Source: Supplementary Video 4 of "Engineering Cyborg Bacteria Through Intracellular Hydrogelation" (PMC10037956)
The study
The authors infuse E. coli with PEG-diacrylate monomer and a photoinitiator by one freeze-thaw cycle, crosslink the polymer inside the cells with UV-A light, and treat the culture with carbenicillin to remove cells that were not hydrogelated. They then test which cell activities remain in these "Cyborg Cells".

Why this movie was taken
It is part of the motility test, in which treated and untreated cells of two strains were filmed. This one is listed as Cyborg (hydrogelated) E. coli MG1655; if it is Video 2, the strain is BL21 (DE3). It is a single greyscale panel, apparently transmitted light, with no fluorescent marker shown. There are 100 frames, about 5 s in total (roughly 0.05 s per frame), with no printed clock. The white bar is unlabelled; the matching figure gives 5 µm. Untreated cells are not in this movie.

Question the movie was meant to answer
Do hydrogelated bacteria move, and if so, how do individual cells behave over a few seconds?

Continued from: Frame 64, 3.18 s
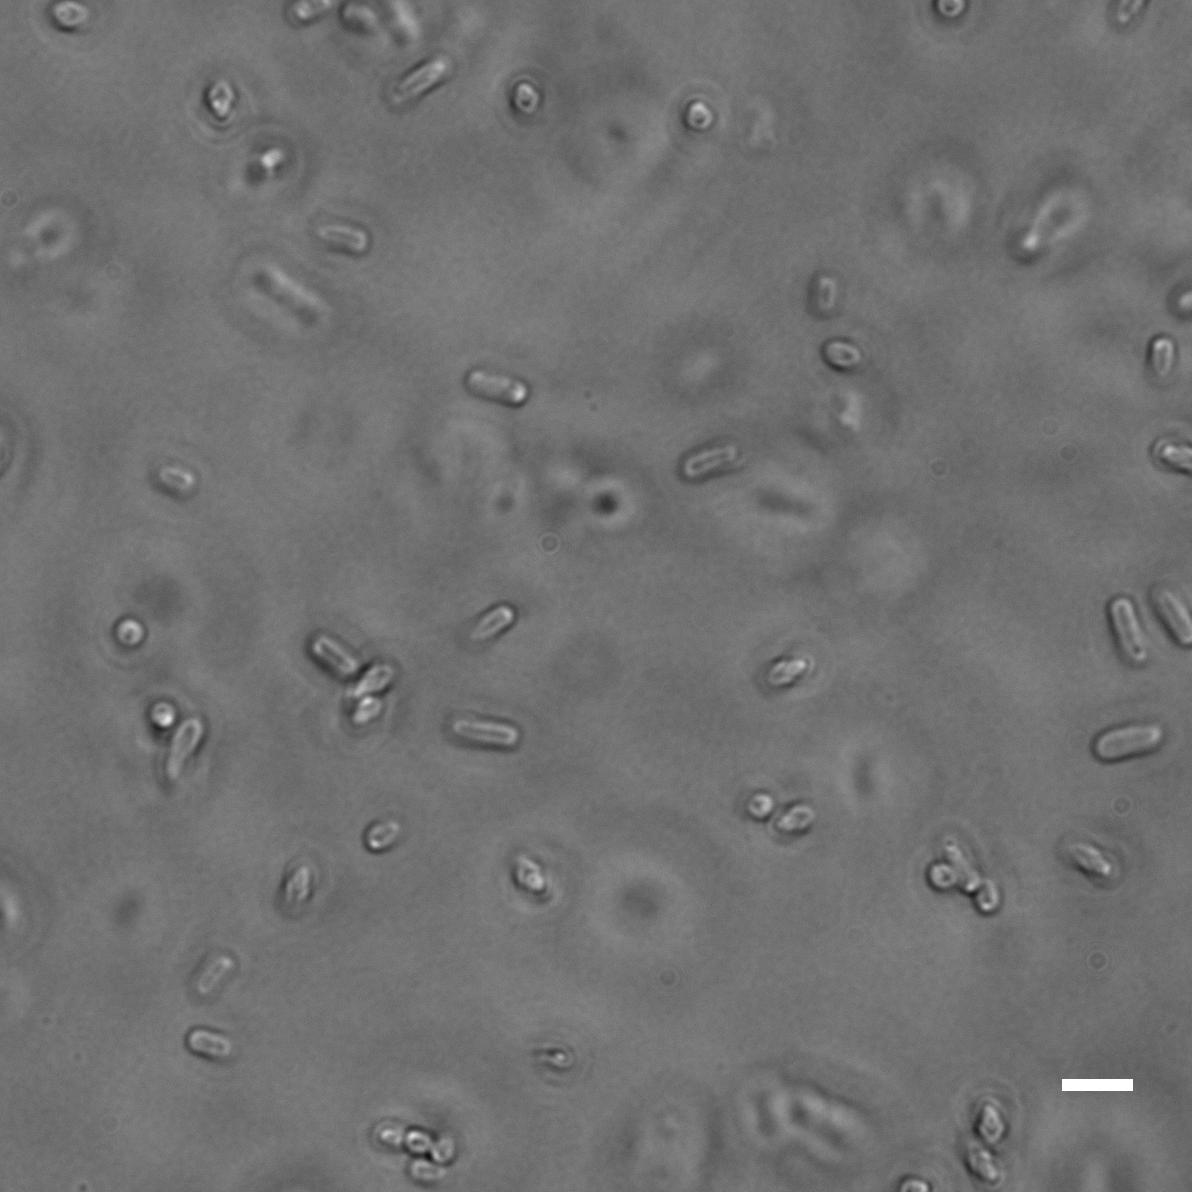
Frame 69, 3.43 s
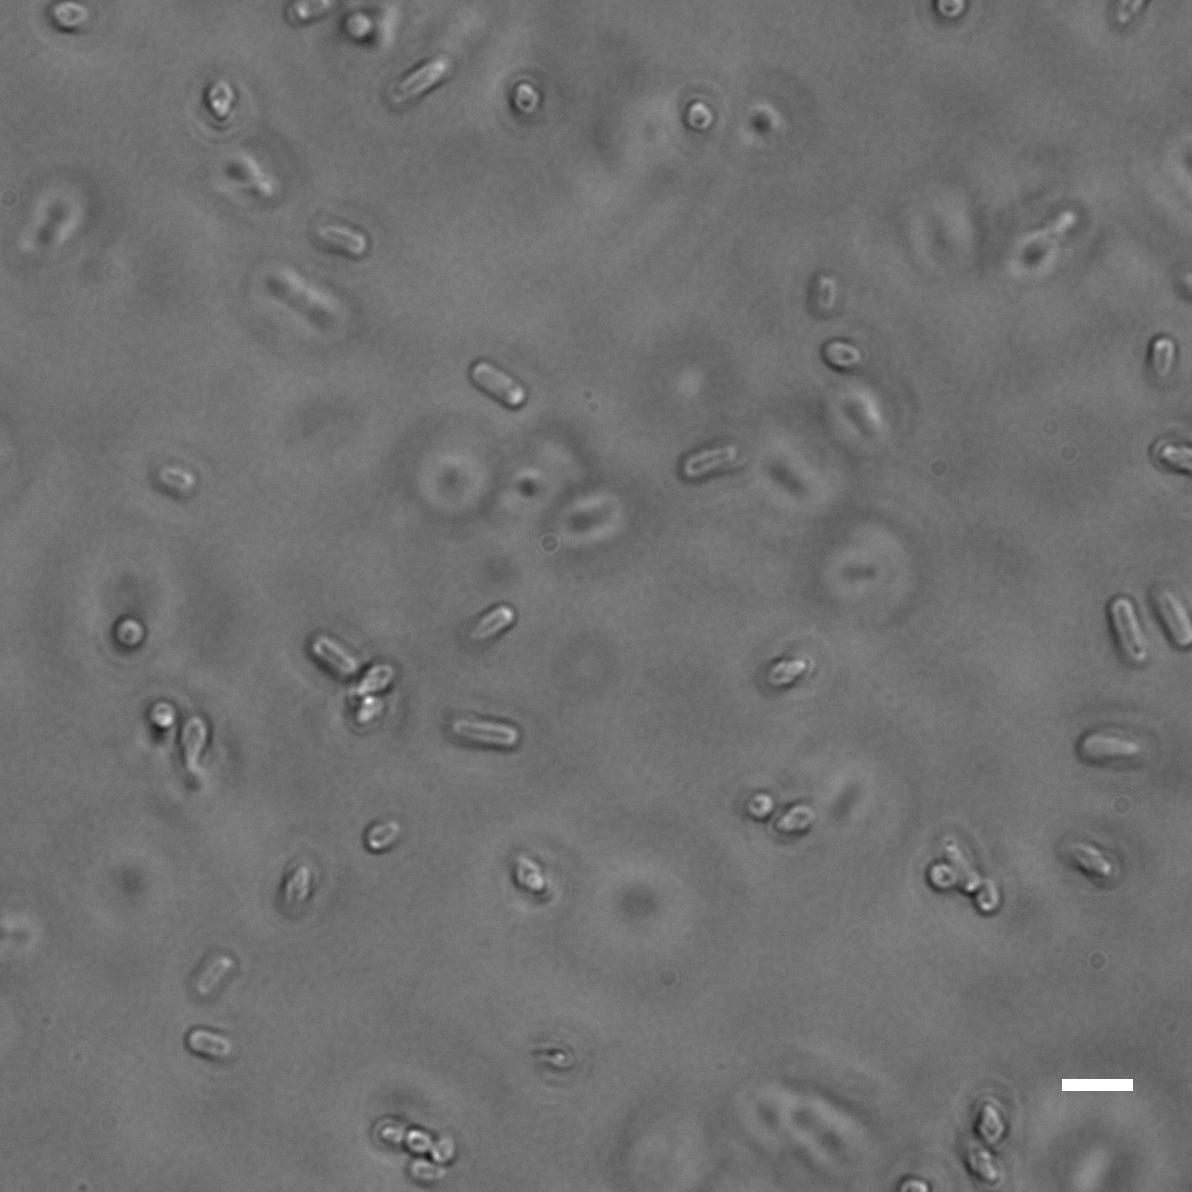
The loose gelled cells still turn and tip independently without running, and the short rod that had drifted sideways from the oval cell does not continue: it lays out into an oblique rod within about 1 µm. That earlier displacement therefore looks less like brief propulsion. The deep rod beside the stuck cell turns by roughly 30°, much of it between 3.33 and 3.38 s, while another deep rod to its left goes from nearly end-on to lying down, shifting little over 1 µm.

The upper-right rod see-saws through depth: its lower end was the sharper one and now its upper end is, so neither end appears fixed at one depth. The mid-field rod turns another 20° or so, and again its bright end, now clearly the lower one, moves only about 0.3 µm while the dim end moves about 1 µm, so it is still pivoting on the same pole. The rod by the round cell at left likewise swings its lower end around a nearly fixed upper end.

This mixture best fits thermal motion of free and partly attached cells, probably in sped-up playback, though weak motor torque cannot be excluded.

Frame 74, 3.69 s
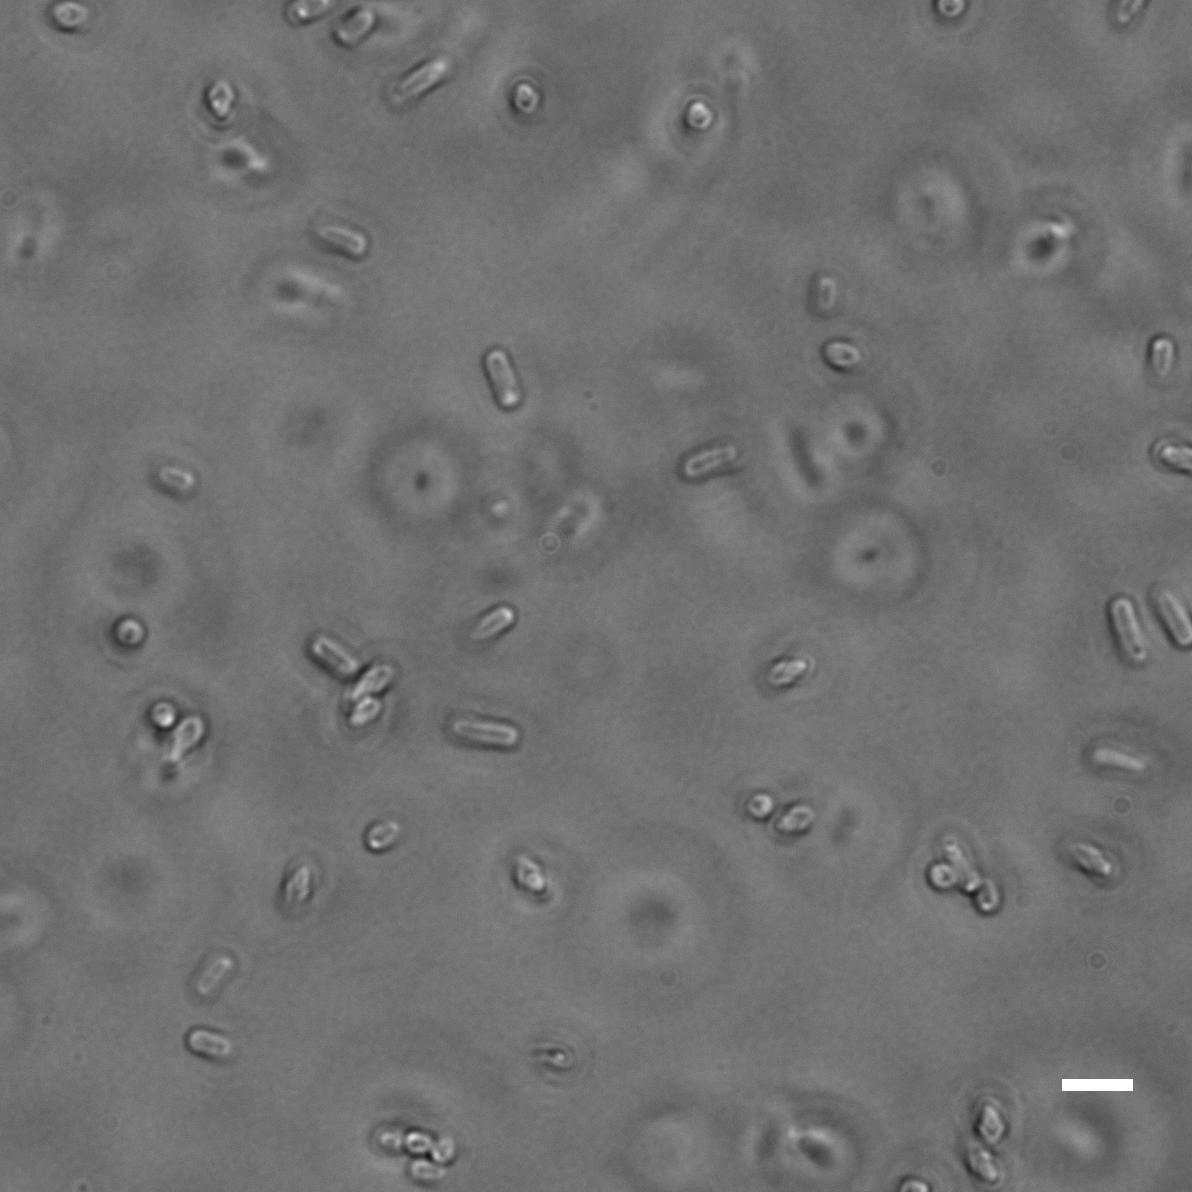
The loose gelled cells mostly keep rocking and tipping, but one poorly focused cell near the top, right of the midline, is now the strongest swimming candidate so far. It is the short rod that turned crosswise in the first moments and left focus near 0.96 s. It moves about 4 µm in a fairly steady direction, roughly 15 µm/s if the timing is real, and at first partly along its visible axis. It blurs as it goes, so tilting could exaggerate the shift; only a continued course would favour flagellar propulsion over drift.

Elsewhere, a blurred rod at upper left steepens until about 3.59 s, then swings back to nearly crosswise. The deep rod beside the stuck cell drifts under 2 µm, largely sideways to its starting axis, as expected of passive motion.

The mid-field rod turns about 35° steadily around its lower end. That end is the bright pole that was uppermost until it passed crosswise near 3.1 s, so the pivot has not changed and attachment at one pole fits well. The rod by the round cell at left still pivots on its upper end.

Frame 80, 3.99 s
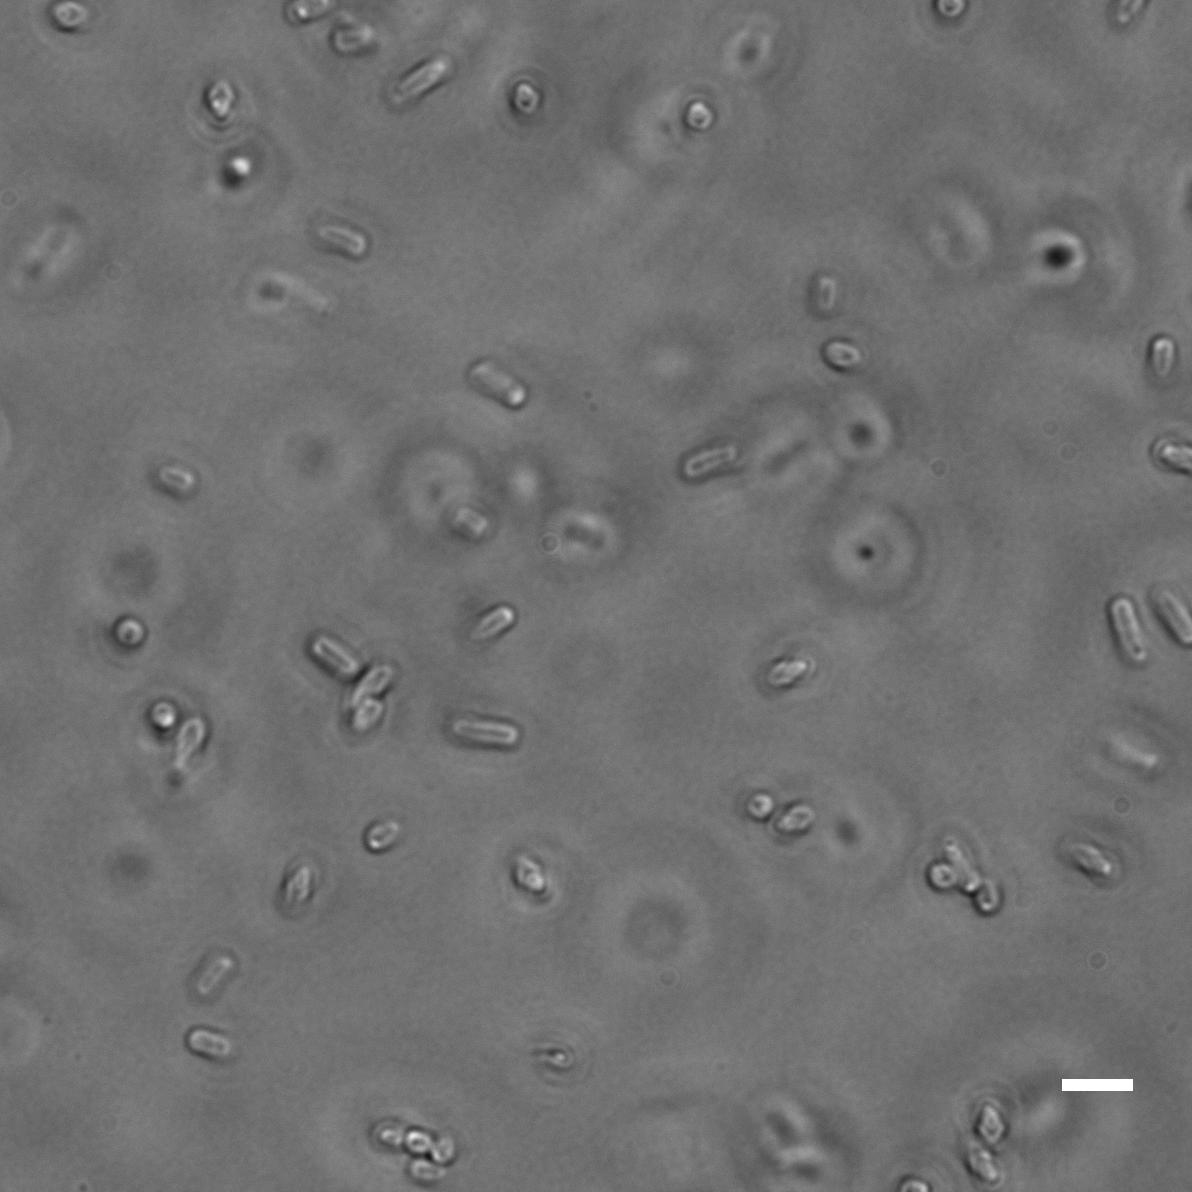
The loose gelled cells keep turning and tipping without running, and the swimming candidate near the top fails its test: instead of continuing its roughly 4 µm course, it stays within about 1.5 µm, so drift or tilt explains that displacement better than propulsion. A short deep cell left of centre shifts about 2 µm by 3.84 s while coming into focus, then stops, again falling short of a run.

The deep rod beside the stuck cell turns roughly 100° in one sense while its centre shifts little over 1 µm. About half comes between 3.74 and 3.79 s, then it slows. A motor under steady load should turn it more evenly. The rod also looks shorter mid-turn, so tilting through depth could exaggerate the jump, weakening the need for motor torque or sped-up playback.

The mid-field rod reverses and flattens by about 40°, its dim end sweeping 2 µm while the bright lower pole moves only about half a micron, so it stays attached at that pole. The upper-right rod tips nearly end-on in place.

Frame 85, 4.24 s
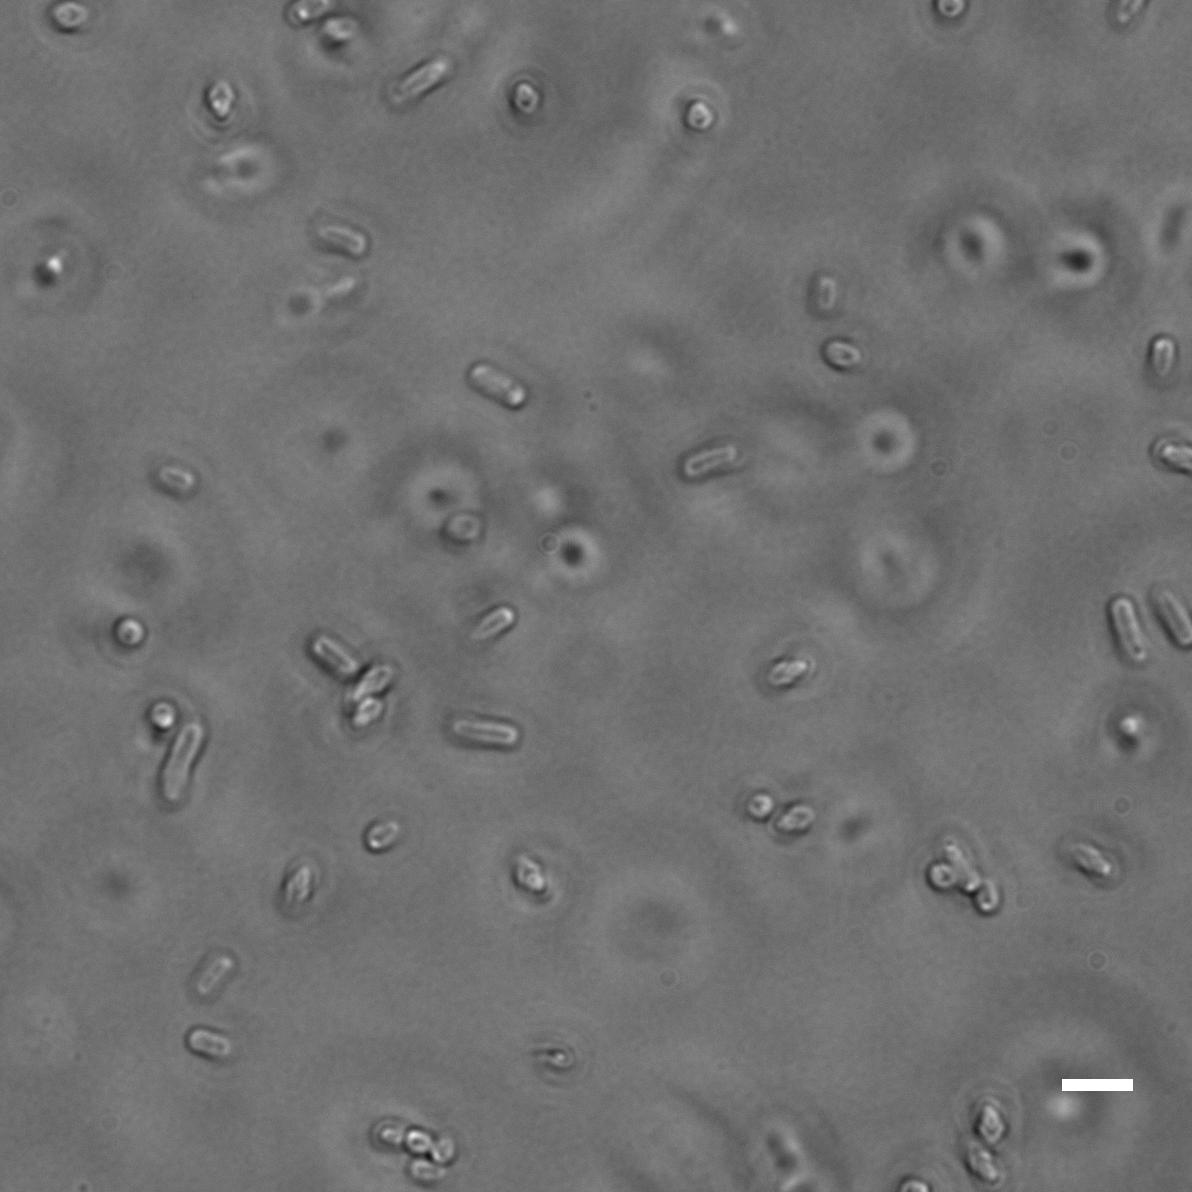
The loose gelled cells mostly tip through depth in this interval, in opposing senses and still without a run. The mid-field deep rod that lay crosswise stands nearly end-on by about 4.09 s and stays that way. The long rod below the stuck pair at right, now blurred, steepens by some 40 to 50°, then ends nearly on end. Near the upper left, an end-on cell lays out instead. Each shifts only about 1 to 2 µm, so the cells are free to rotate in three dimensions but turn independently, as thermal tumbling would produce.

The former swimming candidate near the top moves again, by about 2.5 µm. One quiet interval was therefore weaker evidence against propulsion than I implied. Yet it starts largely across its visible axis and slows by the end, which still favours drift.

The rod by the round cell at left brings its sunken lower end back into focus, reaching nearly 6 µm, while its upper end barely moves. That supports attachment there. The stuck cells remain fixed.

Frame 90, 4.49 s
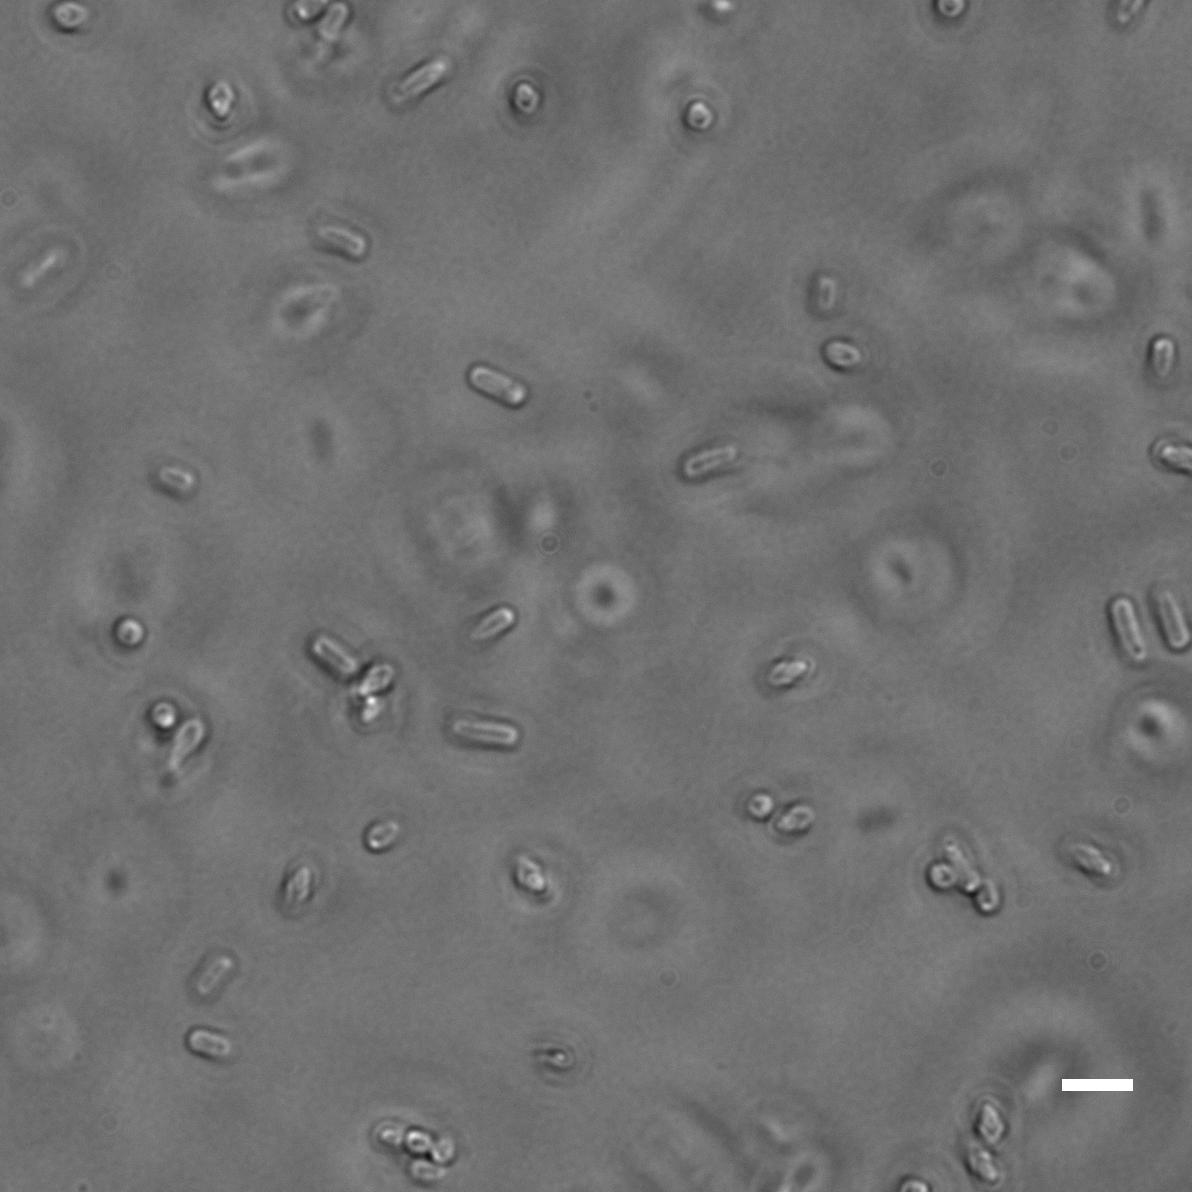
The loose gelled cells keep tipping through depth and drifting, and the largest displacement again lacks the direction expected of swimming. A deep mid-field cell, seen nearly end-on throughout, moves about 3.5 µm sideways, near 15 µm/s if timing is real. Its long axis points mainly through depth, so flagella would push it in or out of focus rather than across the field. Drift therefore fits better, and the speed again favours sped-up playback or some local flow.

The end-on cell near the left edge lays out into a full rod within about 1 µm. Near the top left, a blurred cell passes through end-on at 4.34 s and emerges upright. The rod by the round cell at left dips its lower end again, pivoting on a nearly fixed upper end. The smallest cell in the nearby cluster also rocks slightly, so my description of the clusters as fixed was too absolute. The former swimming candidate shifts only about 1 µm before being cut off at the field edge.

